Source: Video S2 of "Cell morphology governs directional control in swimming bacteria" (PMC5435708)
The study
The authors treat a chemotactic strain of Escherichia coli (AW405) with cephalexin, an antibiotic that blocks cell division while growth continues, to obtain motile cells of different lengths. They track them swimming in a homogeneous medium without chemical gradients.

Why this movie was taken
It is an example of the treated population two hours into the experiment (60 µg/mL cephalexin; mean length 8.3 ± 3.0 µm), with tracks superimposed by the authors' software. Phase contrast, 10X objective, 33 °C, one focal plane mid-chamber, at least 150 µm from any wall; depth of field 12.4 µm. Blue tracks: cells classed as not actively moving. Red and yellow tracks: actively swimming cells, red for segments classed as runs, yellow for tumbles, using speed and rotation thresholds based on Brownian motion. The yellow circle and differing line thickness are not explained. Recorded at 30 frames per second; many frames in this file are repeats and no clock is shown, so elapsed time is uncertain. Scale bar 20 µm.

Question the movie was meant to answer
How do cells of this length swim, and how does their direction change during and between runs?

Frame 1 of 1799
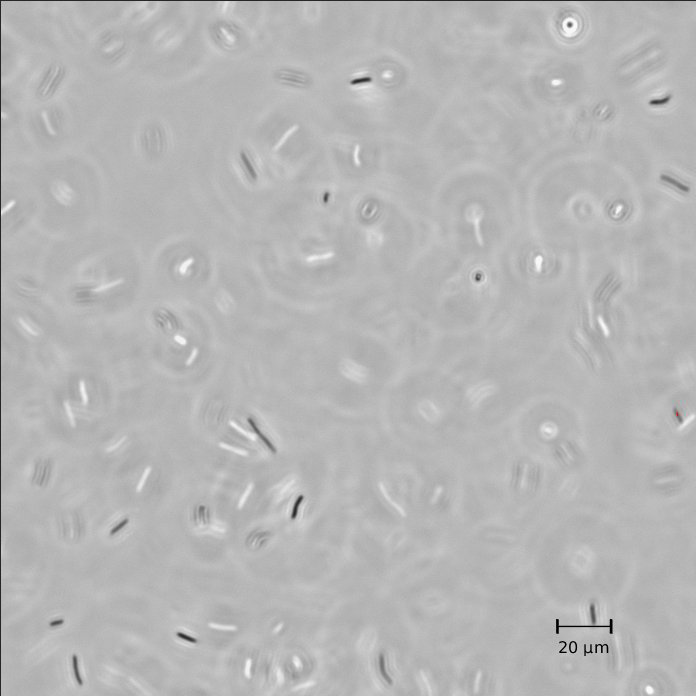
These are E. coli filaments in the making: cephalexin blocks FtsI, the enzyme that builds the division septum, while the side walls keep elongating. A normal cell would divide at a few micrometres. Here many sharply focused cells are about 8-12 µm long, one reaches roughly 16 µm, and a few appear only about 4-5 µm, though a rod tilted out of the plane would look shorter. Most are straight, but several bend gently. Flagella are too thin to see in phase contrast.

In other work on E. coli, flagella sprout along the body, and counterclockwise motors gather them into a bundle that pushes the cell through a run. Phosphorylated CheY makes motors turn clockwise, loosening the bundle so the cell tumbles. With no gradient, switching should be spontaneous. The experiment asks whether a longer body, with more motors to coordinate and rotational drag rising steeply with length, can still reorient.

The population is suspended at many depths and orientations, with bright or fringed cells lying away from the focal plane, and shows no common alignment, as expected without a directing cue. One cell already carries a short run mark, but a single frame cannot show who else is swimming.

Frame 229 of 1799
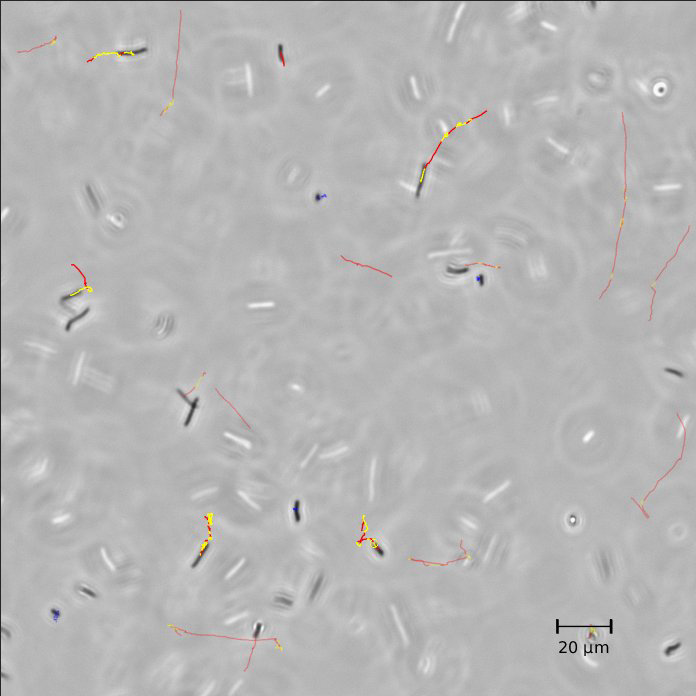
The elongated cells still swim and change direction. One crosses about 70 µm in a nearly straight line, and the three brief tumbles scored along it barely deflect it. Another alternates differently, tumbling, running roughly 35 µm and tumbling again, while the cell already marked at the start curves through its run and then turns sharply. Near the fastest top-left swimmers, one filament is scored almost entirely as tumbling yet still advances along its own axis. Probably only some motors have switched to clockwise there, so the remaining flagella keep pushing a body whose length resists rotation.

A filament below centre-left instead swings through several headings and gains only about 15-20 µm, perhaps because its bundle keeps loosening.

Four cells in focus hardly leave their starting places and merely jiggle, as expected from Brownian motion. Three of them look only about 3-5 µm long, but one visibly lengthens as it rocks, so tilt hides part of their length; they may be neither growing nor energised. Most finished tracks probably end because the cell left the thin focal layer.

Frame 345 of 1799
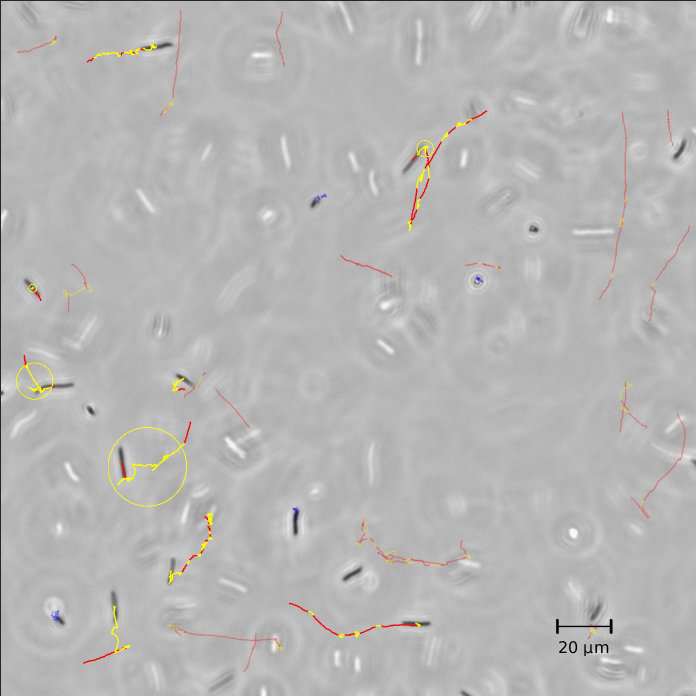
The filaments now change course in two ways: by swinging the body slowly, and by retracing their path. The upper-centre filament swims to the far end of its arc, scores a brief tumble, then travels back almost along the same line with its body still aligned, before turning again. Probably it did not flip its long body, and its flagella re-bundled toward the opposite pole.

The left-of-centre filament instead leaves a short run and spends about 35 µm of path scored as tumbling. Its body swings through several headings before it runs off along a new one, so some flagella probably kept pushing. A circle spans that tumble as the run resumes, apparently marking its extent. The lower-centre filament covers about 50 µm with brief tumbles and only modest bends, while the upper-left one still creeps along its axis.

Two of the short non-swimmers lengthen as they rock, and the third shrinks to a round spot, so tilt hides much of their true length.

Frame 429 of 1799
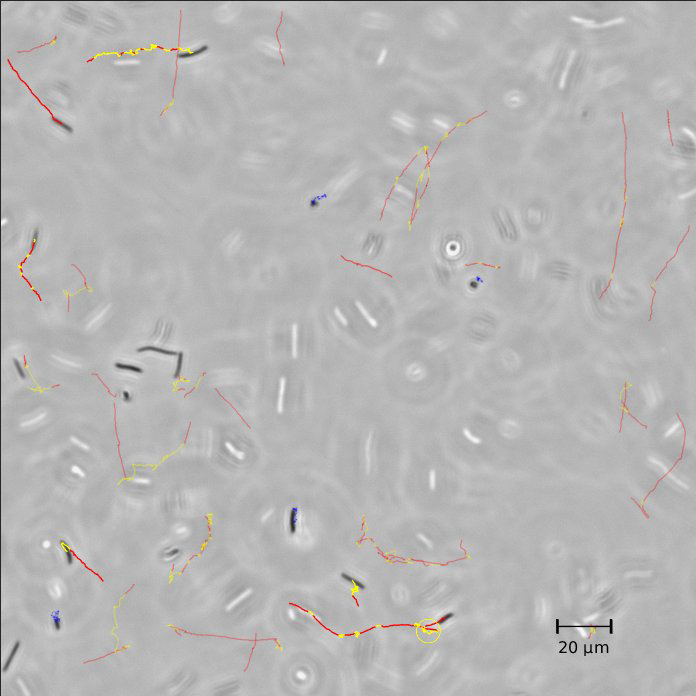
The filaments keep escaping tumbles by either route, and the runs that follow are long. The upper-centre cell follows its near-reversal with a second sharp turn and about 30 µm of gently curved run, interrupted only briefly. The left-of-centre filament, after its long tumble, swims nearly 30 µm almost straight, so its flagella have probably gathered into one coherent bundle.

The lower-centre filament stalls while its body swings, then leaves on an oblique new heading. That pause suggests thrust was lost or opposed before the bundle re-formed. A newcomer just above it swims in a little way and then tumbles in place, its body swinging from upright to crosswise. Another newcomer, at lower left, runs about 20 µm and then tumbles, its body swinging steeper.

The upper-left filament still creeps, gaining about 12 µm while a newcomer beside it covers more than twice that in under half the frames. This supports opposed or uncoordinated motors there.

Leaving focus is not the only way tracks end: the left-of-centre cell's track stopped while it was sharp, close to other filaments.

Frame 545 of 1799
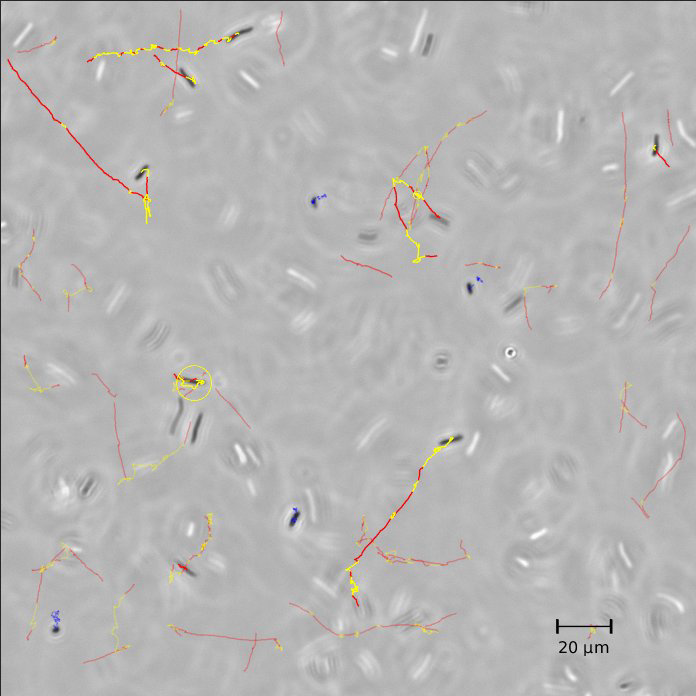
The filaments sustain long straight runs yet still turn sharply, and a large change of heading need not require the body to flip. The fast upper-left cell completes about 70 µm with one brief tumble, then its body swings toward vertical; it moves about 10 µm along that axis and backs up. The lower-centre filament runs on out of focus, but the neighbour that had been tumbling just above it swings its body through crosswise to an oblique line, then covers about 60 µm along it with minor interruptions before its body swings again.

A newcomer near the centre nearly reverses its heading while its long axis turns much less. This again suggests that flagella re-bundle toward the other pole. At left of centre, another cell shuttles within about 10 µm as its body swings, probably because no stable bundle forms. The upper-left creeper gains nearly 20 µm more along a wavering path still scored mostly as tumbling, so substantial thrust persists. The lower-left newcomer leaves its tumble roughly at right angles to its old heading.

The four non-swimmers have moved no more than about 5 µm since the start.

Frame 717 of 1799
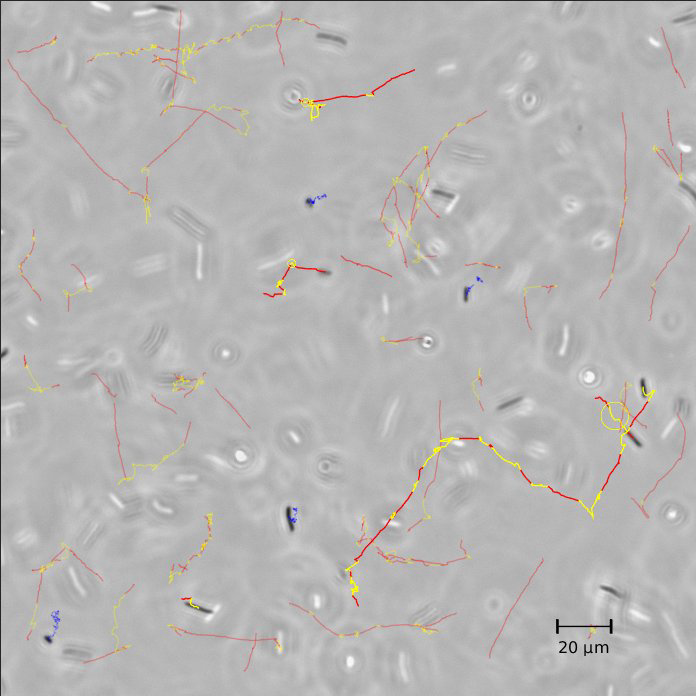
The filaments are turning in three dimensions, while tumbles that leave them oriented much as before barely interrupt their progress. The long swimmer that came up from below centre covers about 110 µm more. Many short tumbles are scored along its curving path, so it is probably still propelled through them, by flagella left in the bundle. It then turns by about a right angle, but its heading and body do not turn together: the body pivots on past upright while the cell leaves the opposite way, so the former trailing end probably leads now, as in the earlier near-reversals. It also blurs and shortens there, so some tipping in depth is likely. Near the end it crosses a newcomer, so identities there are less secure.

The fast upper-left cell runs about 30 µm, tumbles through a broad hook in which it briefly looks end-on, and leaves nearly backwards. A newcomer to its right runs about 40 µm, then tumbles in place and ends looking round, probably tipped end-on to the focal plane.

At lower right, another covers about 40 µm with no scored tumble. The upper-left creeper gains nearly 30 µm before blurring out of focus. The four non-swimmers have shifted only about 5-7 µm since the start, all toward the same lower-left side, which suggests a slow common flow or drift.

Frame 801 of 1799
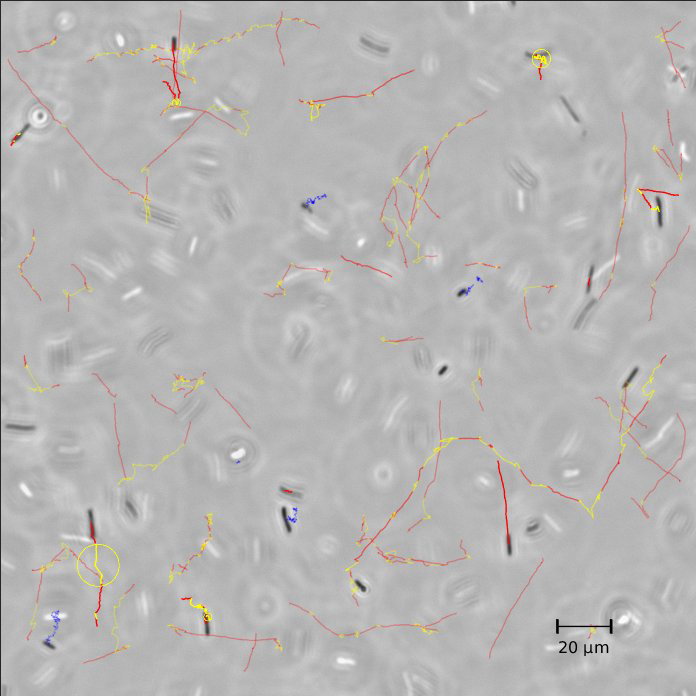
The filaments are separating two outcomes of a tumble: some barely deflect the run, others nearly reverse it. A newcomer at lower left swims about 40 µm; one long tumble is scored midway, yet it leaves on almost the same heading. Probably too few motors switched to turn so long a body. The cell that crossed the long swimmer's path swings its body during a brief tumble, then recovers nearly its former heading.

At upper left and near the right edge, two other newcomers turn by roughly 140°. The right-hand body pivots only about 40-50°, so its former trailing end now leads, strengthening the case for re-bundling toward the opposite pole.

Body rotation also occurs with little progress: near the top right, one filament stops, tips from upright until it looks round and end-on, and emerges nearly crosswise almost in place. A cell below centre runs about 30 µm without a scored tumble. The four non-swimmers pivot and shift only 1-2 µm, as passive rods would.

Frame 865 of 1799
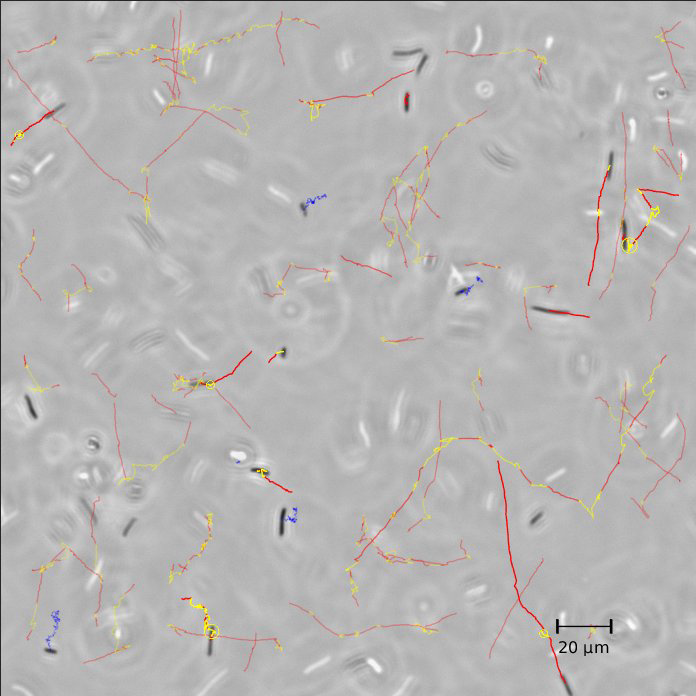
The filaments keep swimming between reorientations, and a single cell can probably turn by either route. The right-hand filament, whose earlier turn suggested re-bundling at the other pole, now swings its body from upright onto a new oblique line, runs about 16 µm along it, then tumbles again.

Long runs need not be straight: the cell below centre adds about 55 µm, bending gently with barely any tumbling, and its body follows the heading. A neighbour near the right edge covers about 44 µm almost straight despite a brief tumble midway, and the filament that pivoted at top right leaves its tumble and runs about 35 µm.

The filament at lower left of centre, about 11 µm long, does the opposite, swinging well away from upright and back while gaining only about 5 µm. Probably its flagella push intermittently off-axis without forming a stable bundle. The cell beside the elongated non-swimmer runs about 13 µm, then also pivots in place. The non-swimmers shift by no more than about 2 µm.

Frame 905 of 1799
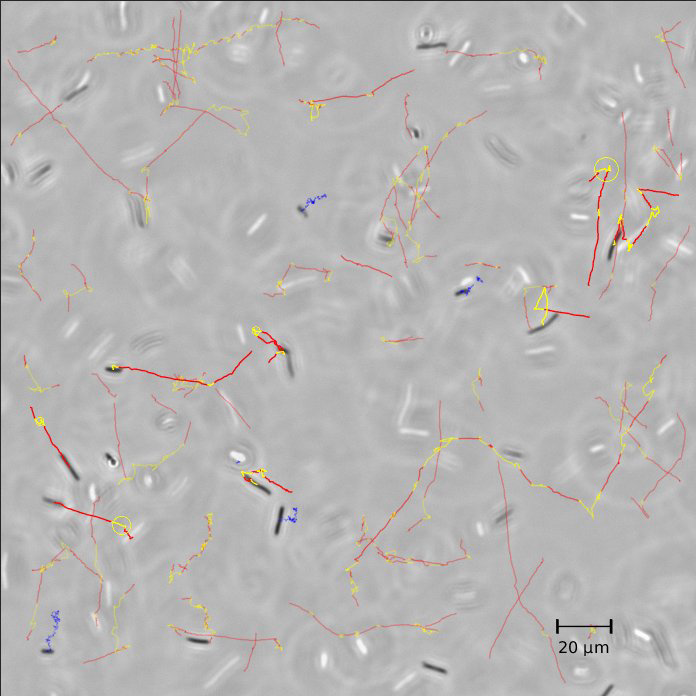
The filaments again leave tumbles by all the routes seen so far. The right-hand filament runs about 9 µm, tumbles, then heads almost straight back while its body tilts by only about 30°. This is its second such near-reversal, which strengthens the case for re-bundling toward the opposite pole.

The newcomer at lower left does the opposite: its body swings through a large angle during a brief tumble, then leads a run of about 28 µm on the new axis. Its neighbour above swims about 27 µm, barely deflected by an early tumble. The left-of-centre cell turns roughly 45-50°, runs about 35 µm and then tumbles again, looking shorter, so probably tipping in depth.

Two filaments rotate without much progress: the one right of centre swings from crosswise to upright and partway back, and the one at lower left of centre goes from upright to crosswise, showing its full length of about 12 µm. Probably their flagella push off-axis without a coherent bundle. The non-swimmers shift only about 1 µm.

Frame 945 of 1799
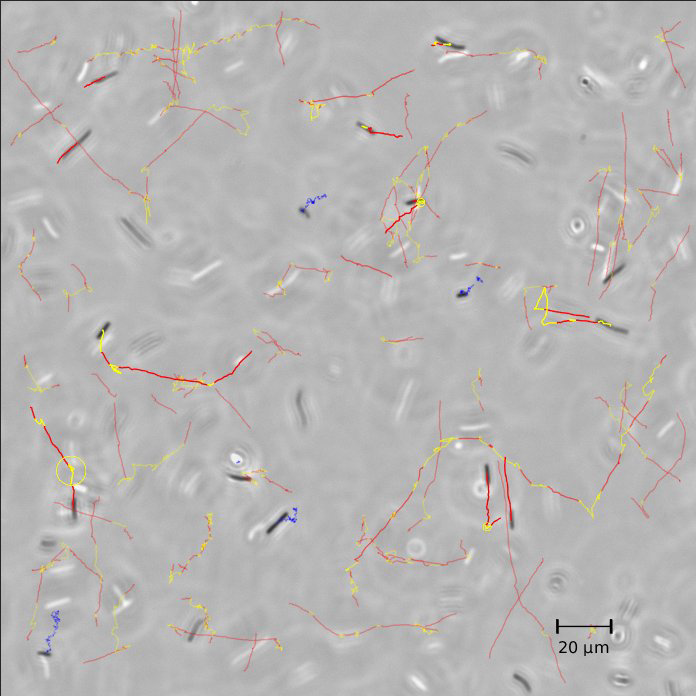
The filaments rotate during tumbles, but the direction of the next run depends on which end then leads. The cell right of centre completes its tumble: having entered swimming one way and swung toward upright, its body settles back crosswise and runs about 24 µm almost straight back, so its flagella probably re-bundled at the other pole. The lower-left filament shows the smaller outcome, rocking almost in place before leaving about 30-35° off its old heading.

The left-of-centre cell regains its length as it pivots, supporting the earlier tipping in depth, then runs briefly and tumbles again while still advancing. At lower right, two newcomers swim about 17 and 23 µm in opposite directions, as expected without a gradient.

The elongated non-swimmer, about 12 µm long, swings by about 33° without translating, roughly three times what it usually wanders in so few frames. A swimmer lying out of focus passes close to its lower end late in this swing, so stirring by neighbours may add to Brownian rotation; weak flagellar torque is also possible.

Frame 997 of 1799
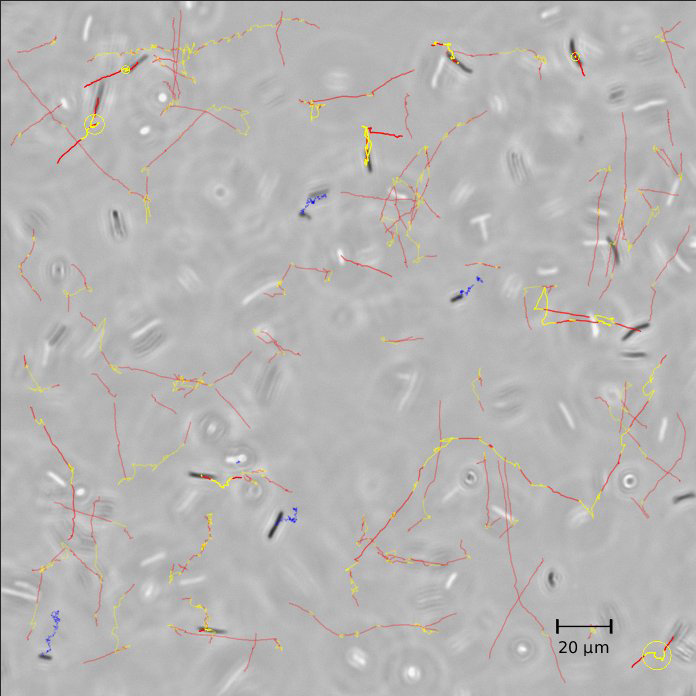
The filaments show how far body rotation and heading can be uncoupled. The cell beside the elongated non-swimmer stalls while its body swings from crosswise to steeply tilted and back, then resumes nearly its old heading, so the tumble cost progress but hardly redirected it. The upper-left filament instead keeps its body swing, leaving on an axis about 35° steeper. The left-of-centre cell backs slightly, pivots through a large angle and runs off obliquely.

Two cells shuttle. The right-of-centre filament backs up about 7 µm, then resumes its former heading; the one above centre swings upright and moves back and forth along that axis within about 13 µm. Probably thrust passes between flagella pushing toward opposite poles, without either group prevailing for long.

The central swimmer leaves its tumble about 130° from its entry heading and runs about 28 µm. The elongated non-swimmer tilts only a few degrees more, then swings about 20° back toward upright. Its rotation has therefore changed sense, which argues against steady torque and fits Brownian wandering with some stirring.

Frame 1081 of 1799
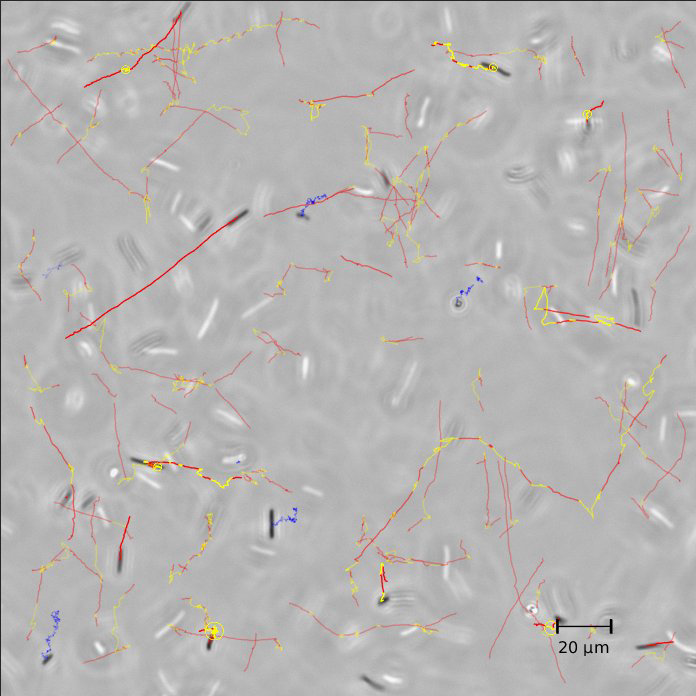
Long filaments can hold one coherent bundle for a long time. A newcomer left of centre covers about 80 µm with no scored tumble, bending only slightly, its body along its heading and its pace fairly even. In normal-length E. coli, rotational diffusion curves runs; a longer body resists this strongly.

The shuttling cell above centre escapes, swinging about 40° and running about 25-30 µm, so one flagellar group probably prevailed. A newcomer near the centre tumbles briefly and runs back about 34 µm with its body still aligned, another probable re-bundling at the opposite pole. The top-right filament still advances about 15 µm along its axis while scored mostly as tumbling, so some flagella probably keep pushing. The long filament at lower left of centre pivots from crosswise to upright without progress.

The elongated non-swimmer swings a further 25° or so back to upright, undoing its earlier tilt, so no lasting torque acts on it. The non-swimmer right of centre becomes round, tipping end-on, so its short appearance remains an unreliable measure of length.

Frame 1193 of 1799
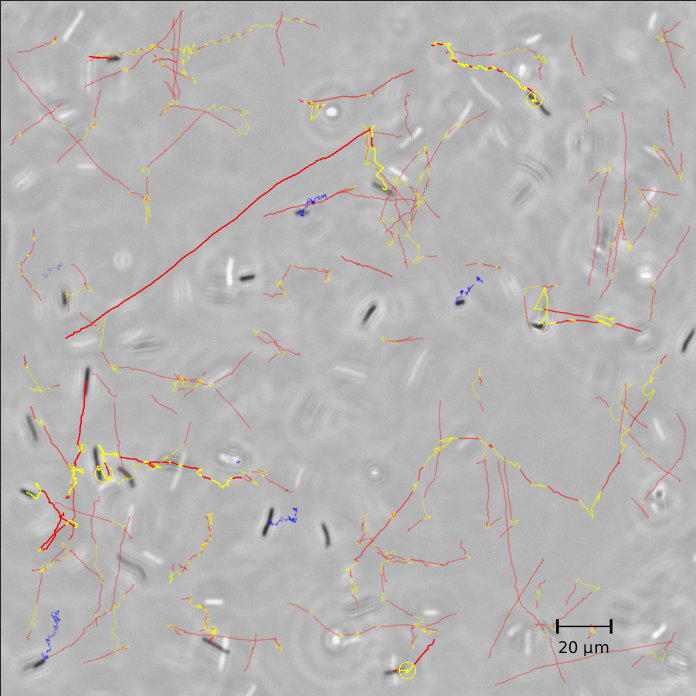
Long filaments sustain a coherent bundle and still turn sharply once it loosens. The runner left of centre extends its path to about 137 µm before the first scored tumble, then turns by roughly 120° onto a downward path. It shrinks almost to a dot in mid-turn and comes out near upright, so it tips through depth while its axis, as seen in the plane, changes by only about 55-60°. The trailing end may now lead, but the end-on view hides which end is which.

At far left, one filament uses both routes in succession. It runs about 15 µm, retraces its path with its body still aligned, then swings its body during a second tumble and leaves obliquely. A neighbour stays in a long tumble, blurring as it probably tips in depth, before running nearly 30 µm.

The left-of-centre filament runs briefly, bends visibly, then pivots toward upright and makes little headway. Competing flagellar thrust could flex so long a body. The top-right filament creeps another 20 µm or so while scored mostly as tumbling, steering gradually as its body swings. The elongated non-swimmer now tilts only slightly.

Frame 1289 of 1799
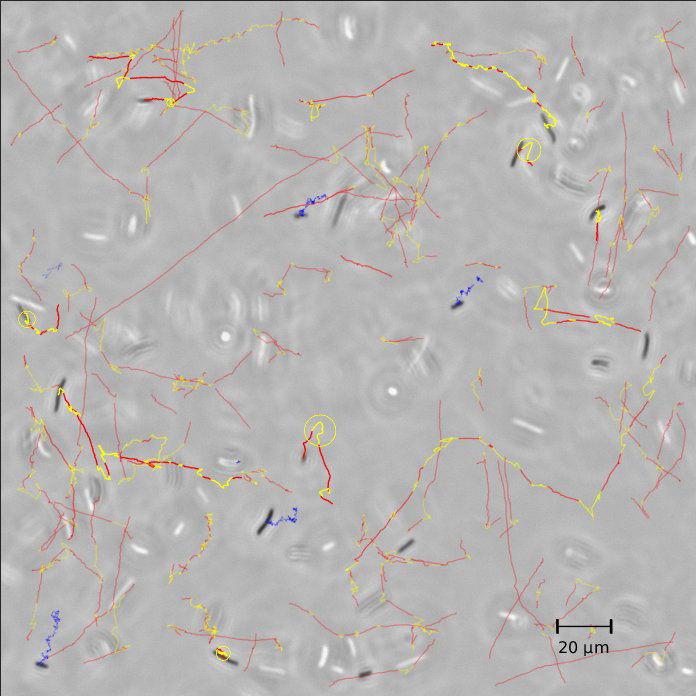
The filaments keep restarting runs after tumbles, and several now lead with the opposite end. The left-of-centre filament, which had stalled near upright, backs away obliquely and runs about 35 µm. A brief tumble hardly alters its heading, then its body swings through upright again. The upper-left cell zigzags, runs about 25 µm, hooks and heads back. Its body tilts during the hook but returns crosswise, so its flagella probably re-bundled toward the other pole. The earlier long runner also leaves its downward path by turning about 135° and covers about 45 µm. In a second tumble its body swings to nearly upright and then to crosswise, yet the new run lies only about 25° off the old one, so a large pivot need not mean a large turn.

A newcomer at far left instead swings its body from upright to crosswise, and its heading follows. The left-of-centre filament's neighbour goes out during a long tumble, returns, and bends visibly, perhaps flexed by opposed flagella. The newcomer near centre reverses while looking short, so probably tips in depth. The top-right filament still creeps about 12 µm through its scored tumble, suggesting residual thrust.

